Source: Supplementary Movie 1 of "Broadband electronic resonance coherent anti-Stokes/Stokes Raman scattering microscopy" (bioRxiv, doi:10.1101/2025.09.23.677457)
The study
The authors build a microscope that records molecular vibrations across the whole fingerprint region without labels, using visible-light resonance to boost signals from light-absorbing molecules such as cytochromes, and test it on beads, living cells and mouse brain slices.

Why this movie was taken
It is the time-lapse test on living HEK293 cells, kept in Hanks' balanced salt solution for 1 h, then sealed on a slide; the authors describe them as undergoing apoptosis. No dyes are used. Five panels, left to right: 1443 cm⁻¹ (grey, lipids), 795 cm⁻¹ (red, nucleic acids), 750 cm⁻¹ (green, cytochromes), 1001 cm⁻¹ (blue, proteins), and a merge. Brighter means stronger signal at that vibration. Ten frames, 4 min apart; the printed clock runs from 4 to 40 min, whereas the paper's figure counts 0 to 36 min. Each image is 51 × 51 pixels of 0.5 µm, 1 ms per pixel, so noise is expected. Scale bar 5 µm (from the matching figure).

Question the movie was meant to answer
Do the distributions of these four signals change over time in the cells, and how do they relate to one another?

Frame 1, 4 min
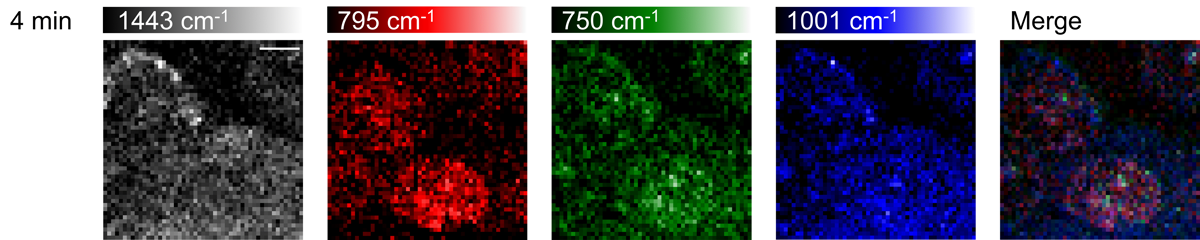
These are human embryonic kidney cells, read by their own molecular vibrations: CH bending mainly in lipids, nucleic acids, the heme of cytochromes, and protein, probably through phenylalanine. Normally DNA and much of the RNA sit in the nucleus, while cytochrome c carries electrons inside mitochondria. HBSS supplies salts and usually glucose but no amino acids or serum, and sealing limits gas exchange. In apoptosis generally, mitochondria release cytochrome c, caspases activate, chromatin condenses and the membrane blebs; the series asks whether these pools redistribute.

At 4 min the cells are still largely intact. Two nuclei stand out by nucleic acid signal, the lower one, about 12 µm wide, much stronger, perhaps because it lies better in focus or has denser chromatin. Protein fills the cell bodies diffusely. Lipid-rich spots line the upper cell's free margin, some shared with protein, which could be membrane folds, small blebs or droplets.

The cytochrome-band signal extends through the cytoplasm but is strongest over the lower nucleus. The authors read cytochrome signal in the nucleus at this stage as early nuclear translocation of cytochrome c, which other work reports in cells with DNA damage (PMC8409293). Mitochondria above or below the nucleus could also explain it, as could overlap from tryptophan or from DNA, which has its own band near 749 cm⁻¹ (PMC9759543). One noisy frame cannot separate these, nor does it show fragmented nuclei, so apoptosis here rests on the authors' description.

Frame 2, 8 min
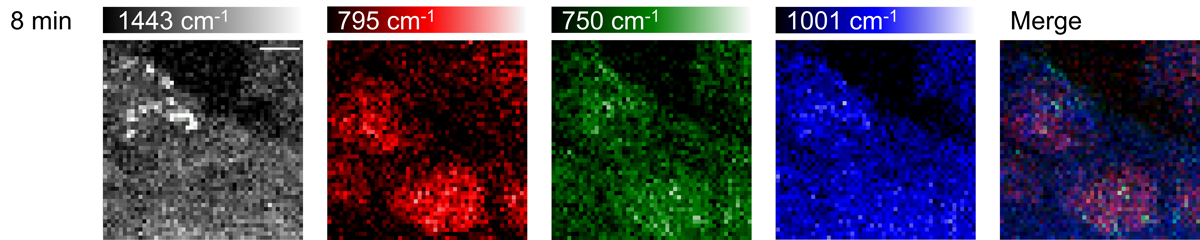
The upper cell is the one remodelling. The lipid-rich spots that lined its free margin now form a branched chain reaching inward across the nuclear region, and some coincide with protein and cytochrome-band spots. Its margin has also gone from a rounded, notched outline to a straighter edge. Folding or retracting membrane, or clustering droplets and vesicles, could do this within 4 min. At this depth resolution the chain may lie above the nucleus rather than inside it.

The upper nucleus gives a stronger, slightly more compact nucleic acid signal. Early chromatin condensation would fit, but so would a nucleus moving into focus. The lower nucleus keeps its size and stays unfragmented.

Protein signal rises across every cell, by about 60%, and lipid rises with it by about 40%, including in the neighbour beyond the gap, while the gap itself stays dark. Cells starved of amino acids would not make that much protein in minutes, so a focus or intensity-scaling change is likelier. The cytochrome band holds steady over the lower nucleus but rises by half over the upper one, so the two are now about equal; the same focal change, or material lying with the lipid chain, could produce this.

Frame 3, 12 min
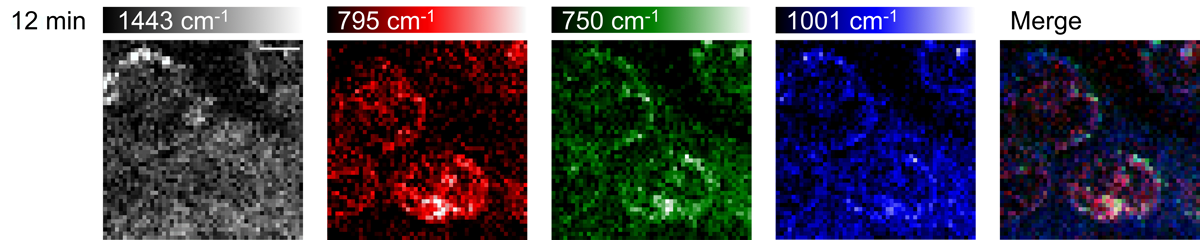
Nucleic acid is now concentrated at the edges of the nuclei. The upper nucleus has become a rim around a dimmer centre, and the lower one has a bright rim with an intense clump along its lower edge. Chromatin gathering against the envelope is a known early stage of apoptotic condensation, so this fits the authors' description, though neither nucleus has clearly shrunk or fragmented.

A focal plane nearer mid-nucleus could also reveal peripheral heterochromatin. Favouring some focus shift, a third nucleus appears at the left, the neighbour gains a rounded outline with a bright spot inside, and protein signal falls broadly, undoing the earlier rise. The upper cell's lipid chain has also given way to an arc along its outer margin, so the remodelling and compaction I read at 8 min may have been largely focal.

The cytochrome band follows both rims and the clump, and protein also marks the clump and parts of the rims, more faintly. Perinuclear mitochondria could contribute, but DNA has its own band near 749 cm⁻¹ (PMC9759543), so such close overlap makes spectral cross-talk plausible and does not demonstrate cytochrome release.

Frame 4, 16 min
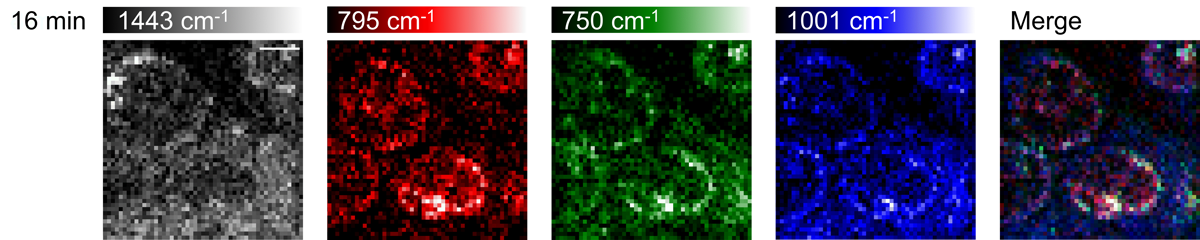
The nuclei keep their peripheral pattern, so the rims seen at 12 min were not one-frame noise. The lower nucleus still has nucleic acid along its rim and in the clump at its lower edge, and protein in the clump strengthens, with fainter protein along the rim and around the left nucleus. The clump covers about 10 µm², or some 3.5 µm across, which is the size of a nucleolus. In label-free Raman images of other cell lines, nucleoli 3 to 5 µm wide appear as shared RNA and protein domains, whereas condensed mitotic chromosomes give little protein contrast (PMC9759543). That leans toward a nucleolus near the edge, although chromatin packed with its proteins remains possible. The clump has no matching lipid peak, which argues against a droplet or membrane stack.

The neighbour's spot, shared by nucleic acid, protein and the cytochrome band, brightens and its nuclear outline is clearer, as the same kind of body coming into focus would do.

No nucleus has clearly shrunk or fragmented, so progression beyond early condensation is not shown. The cytochrome band sharpens into an arc along the lower nucleus, perhaps from perinuclear mitochondria, but its overlap with the other bands still leaves cross-talk possible.

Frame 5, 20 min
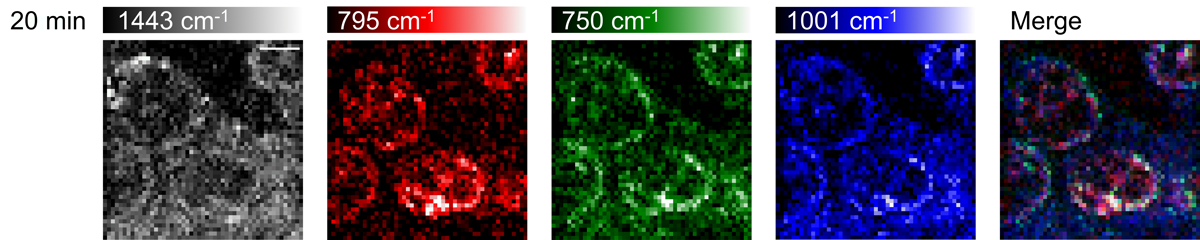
The nuclear edges become better defined in several cells at once, so chromatin and protein at the nuclear periphery now look like a shared, lasting arrangement. Protein traces a more continuous border around the upper and left nuclei, and the cytochrome band follows the same borders. In the lower nucleus, nucleic acid fills slightly more of the rim, while the bottom clump keeps its area of about 9 µm² and brightens a little in protein and the cytochrome band, still without a clear lipid peak of its own. Chromatin condensing against the envelope would fit, though better focus could sharpen borders in several cells together.

Lipid also outlines the upper nucleus, so the arc I placed on that cell's outer margin at 12 min probably lies at or near the nuclear envelope, where cytoplasm is thin.

The nuclei hold their approximate size and none fragments. Perinuclear mitochondria may contribute to the cytochrome band, but signal shared across bands could also reflect cross-talk or coherent edge effects, so cytochrome release remains undemonstrated.

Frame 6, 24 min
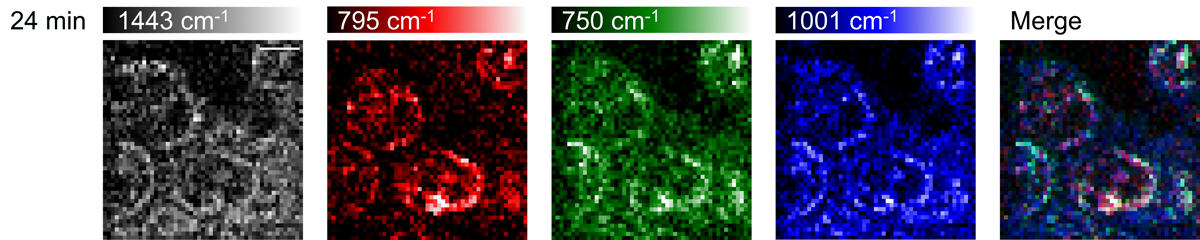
The cytochrome-band signal becomes more diffuse: it rises by roughly half in the cytoplasm between the nuclei and doubles within the upper nucleus, while the rim of the lower nucleus hardly changes and so stands out less. Cytochrome c released from mitochondria would spread like this. Protein also rises, by about a sixth, and lipid and nucleic acid do not, so this is not all bands brightening together; still, scaling of individual bands or a focus change could mimic it, and cytochrome release is not established.

The left nucleus gains a stronger protein and cytochrome-band border, while its nucleic acid and lipid border stays about as before. Envelope and ER membranes, with mitochondria packed close outside them, could give that border.

Lipid outlines the lower nucleus more clearly, consistent with an intact envelope enclosing peripheral chromatin, and now also rises modestly at the bottom clump. The lower nucleus keeps its size. In the upper nucleus, however, the strongest nucleic acid border facing the free margin lies about 3 µm inside the former outline, so its chromatin may be drawing inward, or the plane may be cutting it differently. No nucleus visibly fragments. Patchy cytochrome-band and protein signals also strengthen in the cell to the right of the lower nucleus.

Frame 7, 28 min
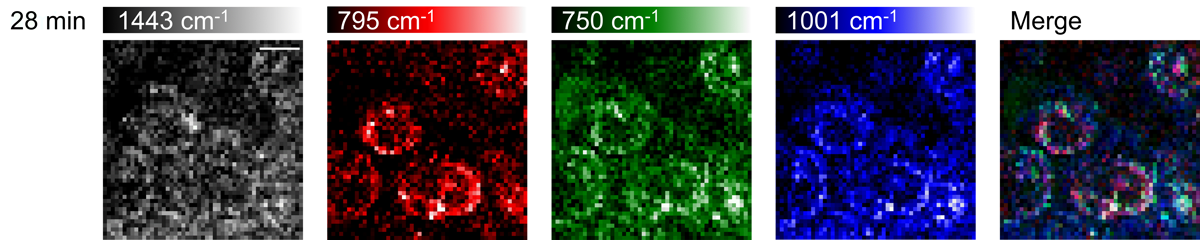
The upper cell pulls back from the gap. Its lipid and protein margin retreats about 3 µm in one interval, and its nucleus looks smaller and rounder: nucleic acid forms a nearly complete ring about 7.5 by 6 µm, against roughly 9.5 by 8 µm at 24 min, with protein tracing the same contraction. The side facing the gap moves most, and the opposite edge hardly shifts. A cell rounding up or detaching while its nucleus condenses would do this, and would fit advancing apoptosis.

The other nuclei do not shrink with it. The left nucleus keeps its border within about half a micrometre, and the lower nucleus is still about 10.5 µm wide, with a bright right rim curving around a dark centre. A simple shift of the focal plane should have changed them too. It cannot be dismissed, because a domed cell is more sensitive to focus, the lower nucleus's bottom clump has shrunk to less than half its area, and faint signal appears in the former gap. Whether the small ring persists will matter.

The cytochrome band follows the upper nucleus's ring. It lies outside the nucleic acid mainly on one side, and a slight sideways offset between these two bands makes that order unreliable, so it does not identify perinuclear mitochondria.

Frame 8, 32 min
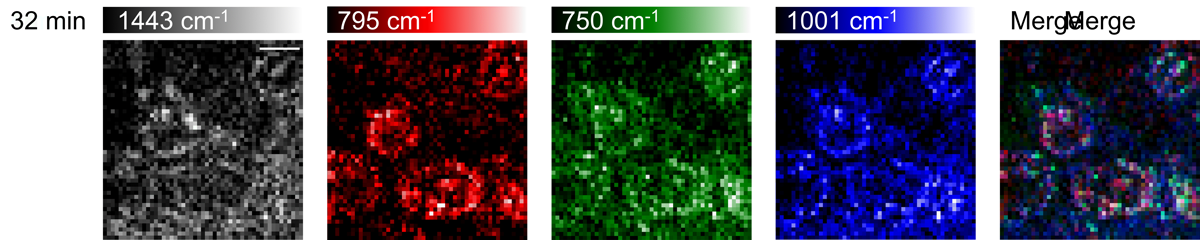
The upper nucleus stays compact for a second frame: protein still traces a ring about 7 µm wide, so the smaller profile I saw at 28 min was not noise. Its nucleic acid looks less like a hollow ring and more filled, which would fit chromatin compacting inward, or a plane grazing nearer the nuclear surface. A bright focus at its upper edge, already present at 28 min and clearest then in the cytochrome band, is now strongest in protein and shared with nucleic acid, with strong lipid at the same place. A chromatin clump or nucleolus would not explain the lipid, so overlying membrane or organelles probably contribute.

The lower nucleus still does not shrink with it. Its outline stays about 10.5 µm across with a bright right rim, while the clump at its lower edge dwindles to a small remnant. Cells can enter apoptosis at different times, so one compact nucleus beside an unchanged one is possible, but the fading clump still points to some change of plane.

The cytochrome band remains patchy around the upper nucleus and strong in the lower-right cell. Its diffuse level eases slightly from 28 min, so it shows no progressive spread that would suggest cytochrome release.

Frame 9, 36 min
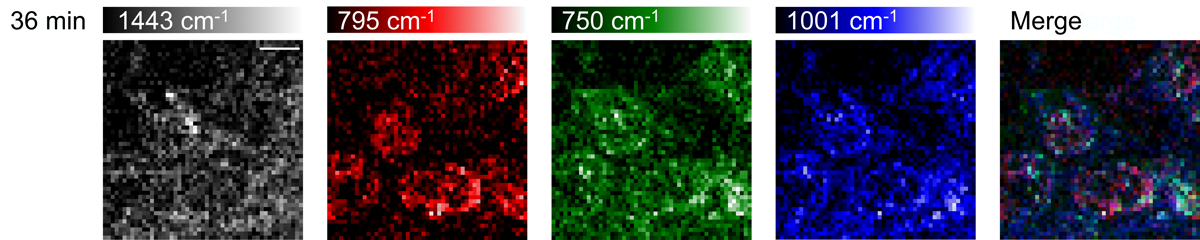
The upper nucleus stays compact for a third frame, so shrinkage is more plausible, but its nucleic acid is now a dimmer disc about 6.5 µm wide without a clear rim, which also fits a plane near its top or bottom. The bright focus in its upper part now separates the bands: the cytochrome band keeps it undimmed, while nucleic acid there falls by about 40% and protein by a third. Fading nucleic acid does not explain a steady cytochrome signal, so at this spot simple cross-talk is unlikely, and mitochondria lying over or beside the nucleus are a reasonable guess.

Elsewhere around this nucleus the cytochrome band forms only a weak, broken border, clearest on one side, and extends patchily through the cytoplasm to the cell margin. The fuller cytoplasmic signal could suggest released cytochrome, but it may reflect focus. Lipid stays concentrated beside the nucleus.

The lower nucleus remains about 10 µm wide, with nucleic acid again mainly peripheral, so the nuclei are not condensing together and none visibly fragments. The cell to its right now has the strongest cytochrome-band patch in the field, shared with nucleic acid and protein, which could be a nuclear body, such as a nucleolus, coming into the plane.

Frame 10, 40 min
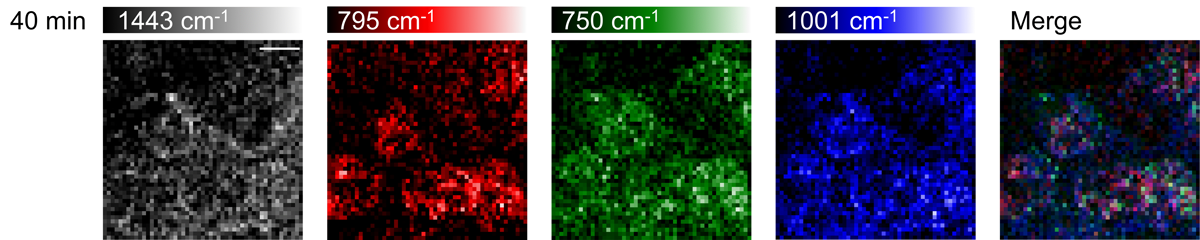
The lower nucleus and its right-hand neighbour lose their boundary in the nucleic acid band: signal fills the dark strip between them, rising by about 70%, while the neighbour itself changes little. Chromatin would not normally cross two cell membranes, so another nucleus or RNA-rich cytoplasm coming into focus, or movement of one nucleus over the other, is likelier. The lower nucleus keeps its bright right edge. The cytochrome band also rises in the strip but falls in the neighbour and hardly changes over the lower nucleus, and protein does not rise with it, so this is a local rearrangement or change of plane rather than a general release of cytochrome.

The upper nucleus stays compact for a fourth frame, with a weaker, broken nucleic acid profile about 6 µm wide. The cytochrome-band focus that outlasted its nucleic acid at 36 min now dims as well, leaving a patchy disc, so that separation did not last. Lipid beside this nucleus also fades.

Over the series, the pools overlap in shifting ways, but no nucleus visibly fragments. Only the upper nucleus shows lasting compaction, and focus could still explain it, so neither apoptotic progression nor cytochrome release is established here.

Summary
These human kidney cells were imaged through the vibrations of their own lipids, nucleic acids, cytochromes and proteins. In living cells generally, chromatin fills the nucleus and most cytochromes lie in mitochondria; in apoptosis, chromatin condenses and mitochondria can release cytochrome c.

At 4 min, nucleic acid filled two nuclei fairly evenly, protein was diffuse, and lipid-rich spots lined the upper cell's margin. By 12 min, nucleic acid was concentrated at nuclear edges, with an intense clump low in the lower nucleus that protein and the cytochrome band shared. Through 20 min, protein and the cytochrome band increasingly marked nuclear borders, with lipid outlining them most clearly at 24 min. At 24 min the cytochrome band also rose diffusely, by about half in the cytoplasm.

Between 24 and 28 min, the upper cell's margin retreated about 3 µm and its nucleus became smaller, staying so to 40 min. The lower nucleus narrowed only slightly, from about 12 to 10.5 µm, while its clump dwindled from 28 min. At 40 min, its nucleic acid signal merged with its neighbour's. No nucleus visibly fragmented. Focal drift or cell movement through the plane probably contributed throughout.

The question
Partly. All four distributions change: fairly diffuse at 4 min, edge-concentrated from 12 to 24 min, and patchier, with a smaller upper nuclear profile, from 28 to 40 min. Cytochrome band and protein match closely throughout (pixel correlation about 0.8), nucleic acid and cytochrome band fairly well (about 0.6 to 0.7), and lipid and nucleic acid least (0.1 to 0.4). Nucleic acid stays mainly nuclear until the blurred 40 min frame. The clearest separation is a spot on the upper nucleus at 36 min, where the cytochrome band persists as nucleic acid and protein fade.

The cause remains unresolved. The authors read the early nuclear cytochrome signal as translocation of cytochrome c, which has been reported in DNA-damaged cells (PMC8409293). Here, however, it moves to the nuclear edge together with nucleic acid, and DNA has a band near 749 cm⁻¹ (PMC9759543). One optical plane, noise and no healthy control prevent attributing these changes to apoptosis or cytochrome release.

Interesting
First, the lower nucleus holds a clump about 3.5 µm across, rich in nucleic acid, protein and the cytochrome band, from 12 to 24 min. Its size and its protein favour a nucleolus over condensing chromatin, by comparison with other Raman work (PMC9759543), though its cytochrome band is unexplained. I am confident it is real, but only moderately of its identity. Z-stacks followed by DNA and nucleolar staining would test this.

Second, the upper cell retracts and its nucleus stays compact from 28 min, while the left and lower nuclei nearly keep their outlines. That argues against a simple focal shift of the whole field. Cells may enter apoptosis asynchronously, or the upper cell may round up or shift in depth. Confidence in true shrinkage is moderate at best; nuclear volumes with a caspase reporter and untreated controls would decide.

Third, the cytochrome band spreads diffusely at 24 min, then slowly declines. Released cytochrome c could do this, but so could focus or scaling of that band, since protein rises too. Confidence in release is low. Mitochondrial labelling, tagged cytochrome c and full-spectrum unmixing could separate these.

